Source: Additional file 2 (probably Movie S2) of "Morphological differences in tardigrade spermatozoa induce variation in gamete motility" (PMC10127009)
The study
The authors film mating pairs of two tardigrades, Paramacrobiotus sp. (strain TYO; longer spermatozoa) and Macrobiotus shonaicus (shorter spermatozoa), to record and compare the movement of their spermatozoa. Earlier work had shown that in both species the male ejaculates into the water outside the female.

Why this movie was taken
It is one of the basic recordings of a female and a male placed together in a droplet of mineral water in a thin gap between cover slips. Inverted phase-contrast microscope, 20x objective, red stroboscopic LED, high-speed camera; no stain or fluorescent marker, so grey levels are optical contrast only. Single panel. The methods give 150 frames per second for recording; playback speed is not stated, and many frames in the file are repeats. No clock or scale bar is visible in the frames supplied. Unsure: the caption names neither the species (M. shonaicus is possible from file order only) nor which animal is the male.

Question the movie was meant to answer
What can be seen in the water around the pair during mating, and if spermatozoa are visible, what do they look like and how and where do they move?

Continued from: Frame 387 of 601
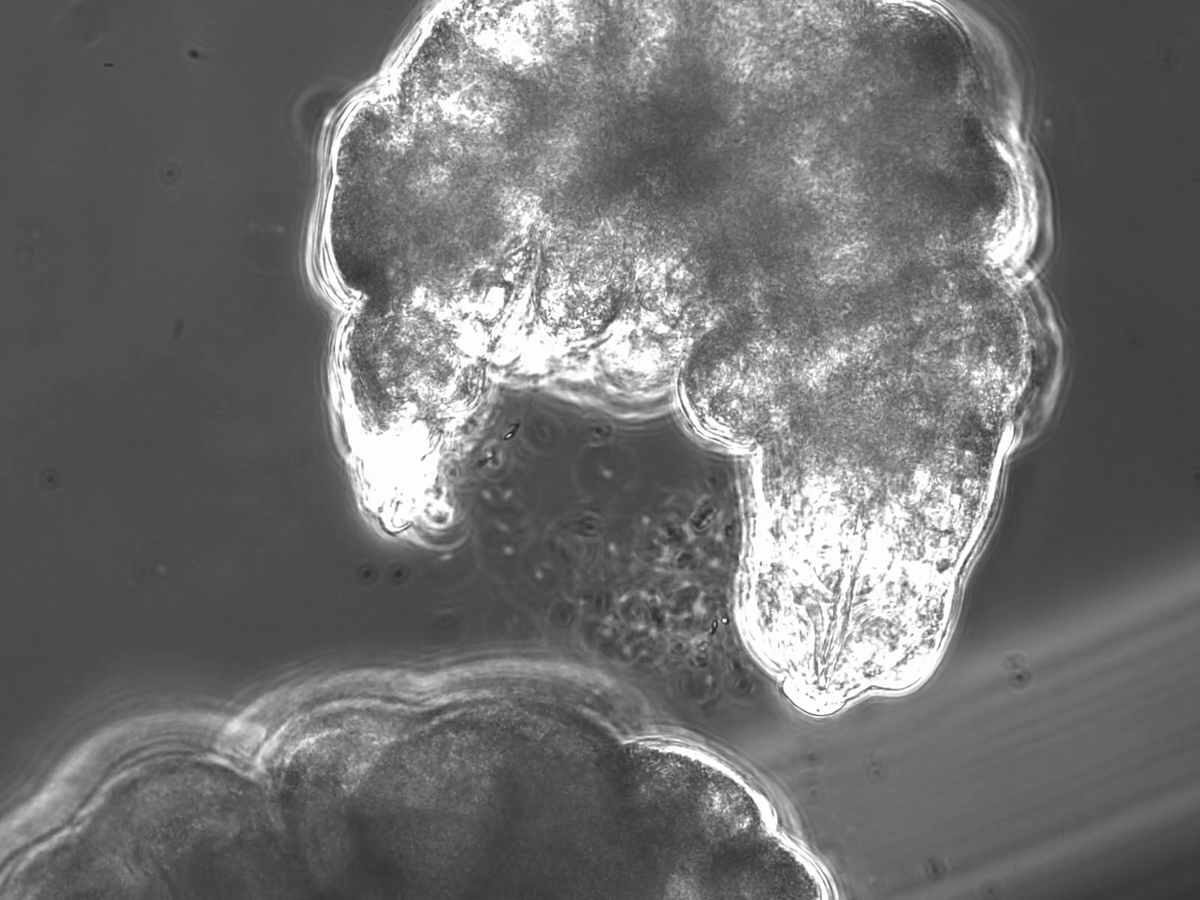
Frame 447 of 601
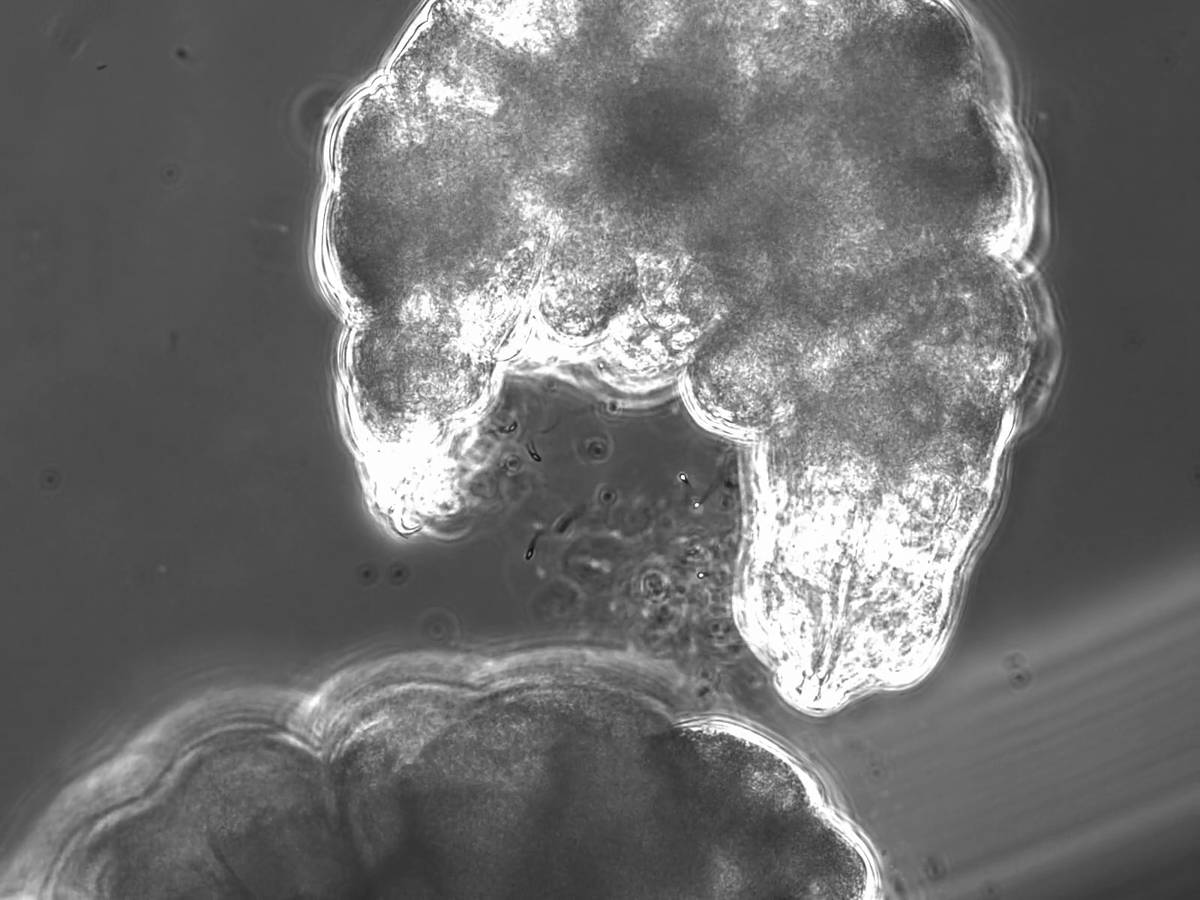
The presumed sperm now separate into a dense group that stays beside the male's head and single cells that move through the bay again, so the clearing there was temporary. Cells first collect along the clawed leg's inner flank, where others had vanished, then spread inward. No packet bursts from his body wall, so they may be swimming back out from above or beneath the leg; because the presumed cloaca lies close by, a slow trickle of newly released cells cannot be excluded.

Two cells can be followed, one leaving the clawed leg and one moving away from the body wall, each with its bright end leading. In the second, the cell's plan is clear: from a bright loop at the front a short strand and a much longer, thinner strand both trail backward, and the long one is a flagellum that bends from straight to hooked to wavy as the cell advances. The cell therefore swims folded, with the joint between head and tail in front, rather than headfirst.

The presumed female keeps sliding beneath the male's head. The group's edge overlaps her blurred margin, but contact is unproven, and the singles' varied headings show no common attraction to her.

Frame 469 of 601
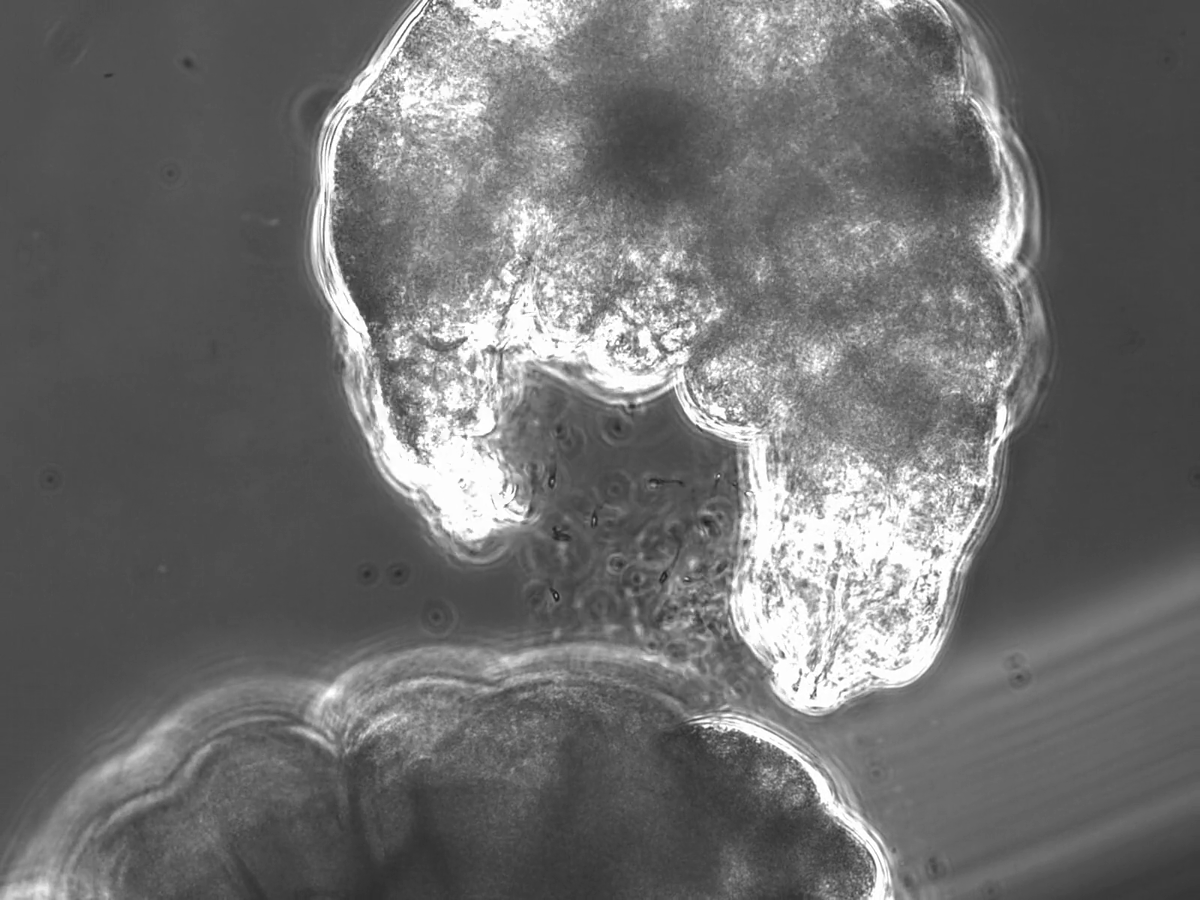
The male is extending his hind leg and sweeping it inward, narrowing the bay that holds the presumed sperm. The leg's tip lengthens toward his head while the notch at its outer base flattens, and curved claws turn toward the bay late in the stroke. Relaxing retractors and fluid pressure probably extend the leg, with trunk bending behind the swing. This could be stepping or an attempted grip, but he holds nothing visible.

Cells near the leg shift inward with it, and the tailed specks behind it follow slightly, so displaced water explains part of this movement. One cell first swims along the leg away from the body wall, bright end leading and its long tail bending behind it, before shifting sideways as the leg closes in: its own propulsion and the leg's flow add together.

Single cells and out-of-focus rings now occupy more of the bay, while the dense group remains beside the male's head. No new packet appears. The presumed female slides slightly farther; contact with sperm remains unproven.

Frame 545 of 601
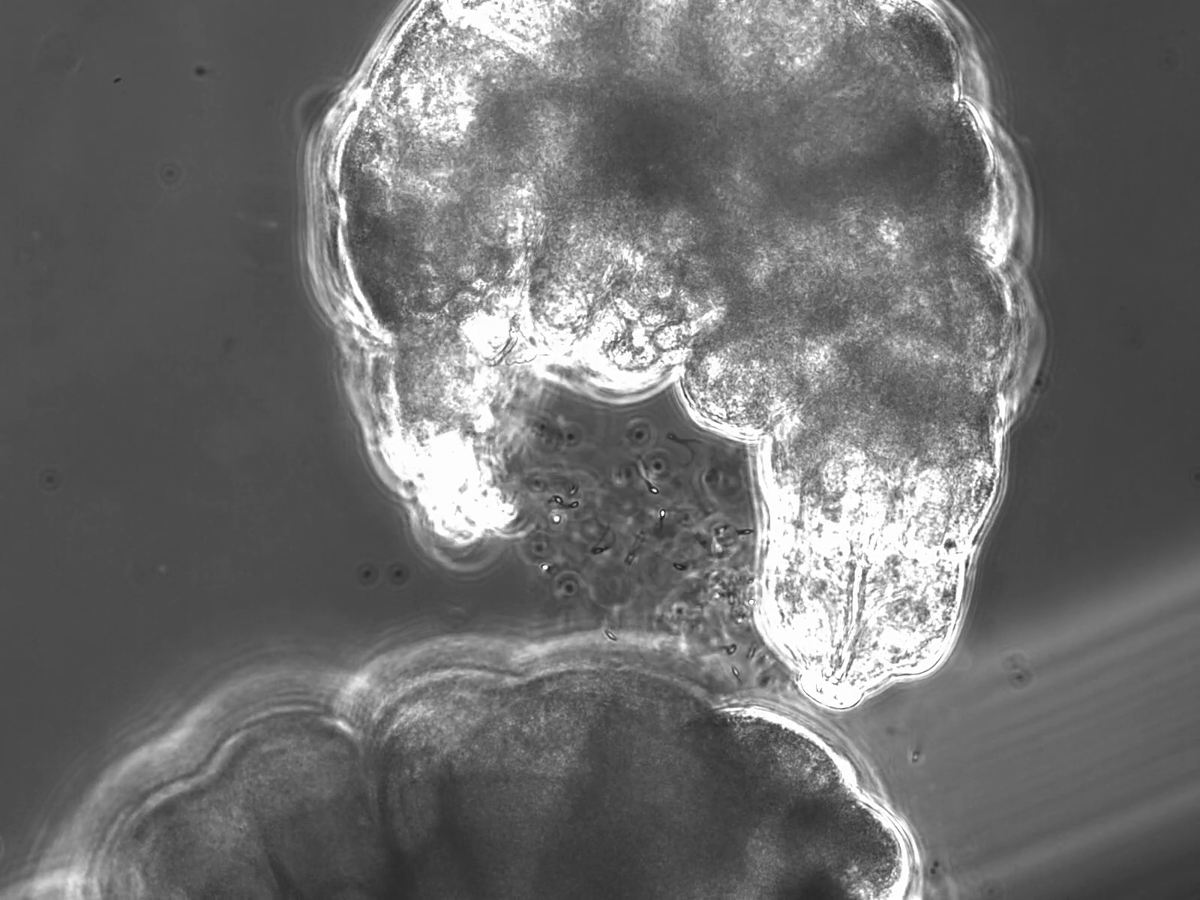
The male swings his hind leg farther inward, then draws it back, so the inward sweep was a stroke rather than a lasting grip on a partner. Its outer edge doubles and blurs during the stroke, as if the leg tilts or rolls. His head end leans away slightly, reopening the bay. Alternating leg and trunk muscles against body-fluid pressure would explain this.

The presumed sperm now occupy more of that bay as single swimming cells. Several come away from the leg's inner edge bright end first, tails bending behind them, and others lie at many angles among changing out-of-focus rings, so they move through the water's depth as well as across it. They do not retreat together when the leg does, so its flow alone cannot explain their spread.

Folds near the presumed cloaca become clearer, but no packet emerges. The dense group stays beside the male's head as the presumed female slides slightly farther. Late on, one cell turns its bright end toward her and moves onto her outline. It is sharp while her rim there is blurred, so it probably passes over or under her; contact is unproven, and the other cells share no heading toward her.

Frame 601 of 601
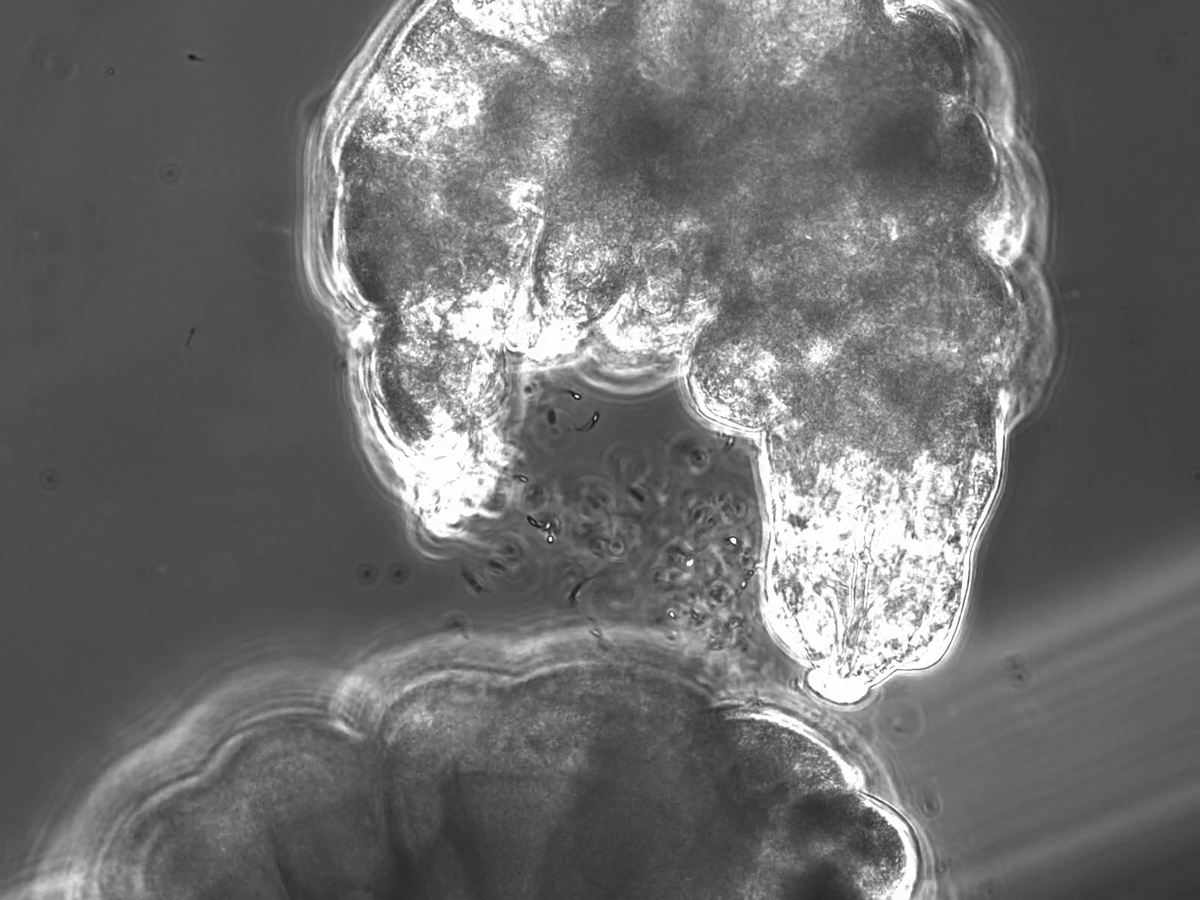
The male shortens and draws back his hind leg, while the presumed sperm thin out near his body wall and stay densest beside his head. Curved claws turn into view, then blur as the leg broadens, consistent with retractor contraction and tilting. His ventral wall folds more deeply near the presumed cloaca without another packet emerging, so the fold is probably bending. His mouth end becomes a bright, rounded tip, perhaps from tilting or protrusion.

A bent cell travels from the leg along the body wall, bright end leading, while its tail beats through S-shaped, straight and hooked forms. Others swim past the claws into open water, tails also bending, which the retracting leg may assist.

The cell that had reached the presumed female's outline moves along it toward the male's head with its tail bending, then blurs from view, still without proven contact. She barely shifts, yet the dense group persists, so her dragging of water is not needed to hold it there; surface accumulation remains plausible. The movie ends with external ejaculation and flagellar swimming well supported, but attraction to her, entry and fertilization not shown.

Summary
Tardigrades move by muscles pulling on a soft, fluid-filled body. From frames 1 to 65 the partners slide past each other, and the upper one flexes and steps with little progress. From about frame 71 it expels a compact packet of small elongated cells beside its hind leg, where an internal line, probably a duct, meets the body wall. This identifies it as probably the male; body contraction may have supplied the pressure. By frame 101 several dozen cells form a fan, and by frame 161 a loose cloud with thin tails showing at its rim. Between frames 195 and 237 cells leave singly, their tails visibly beating, and discharge has probably ended. From frame 311 most gather beside his head, while singles keep crossing the bay enclosed by his curled body until frame 601. Swimming spreads the cells, with flow from both animals adding to it. The presumed female slides away, then back beneath his head. Playback speed is unknown, so frame numbers cannot be converted to real time and no beat rate can be given.

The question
The movie answers much of it. Many similar cells are released into the water outside the partner (from frame 71), and they are almost certainly spermatozoa. Each has a small bright end, a short dark strand and a long thin tail. They emerge from near the male's presumed cloaca, disperse through the bay, then partly gather beside his head (frames 311–601). They swim by bending the tail, with the bright end in front: tails pass between straight, hooked and wavy shapes in cells that travel and turn (frames 213–235, 259–283, 333–363, 439–455, 579–601). One cell crosses the female's blurred outline and moves along it (frames 541–571), probably above or below her. Attraction, contact, entry and fertilization are not shown here; other studies point to chemical attraction and to female behaviour in taking up the ejaculate [PMC9201749]. The cells look clearly shorter than those in the companion recording (Additional file 1). If magnification is the same, the pair is probably M. shonaicus; without a scale bar absolute length is unknown.

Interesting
1. The sperm swim folded, with the joint between head and tail leading: two strands trail from the bright front end (frames 265–271, 445–451). The authors' comparison movie (Additional file 3) likewise plots head and tail from a common base. Confidence is high for the folding, lower for its use; it might protect the head or ease passage. A DNA dye with high-speed imaging would confirm which strand is the head and whether it unfolds at the female.

2. A dense group persists beside the male's head even when the female barely moves (frames 545–601). Sperm may follow surfaces, as bull sperm do along walls and corners [PMC4876399], adhere to one another, or be held by slow flow. The gathering is clear, its cause uncertain. Tracking cells beside inert walls, immobilized males and females, with tracer beads, would separate these.

3. The male ejaculates while curled, so his body encloses the sperm (frames 71–161). The posture may raise body pressure, limit sperm loss, or merely reflect confinement. Confidence is low. Filming many pairs in deeper chambers, and relating curling to release and sperm spread, would test it.

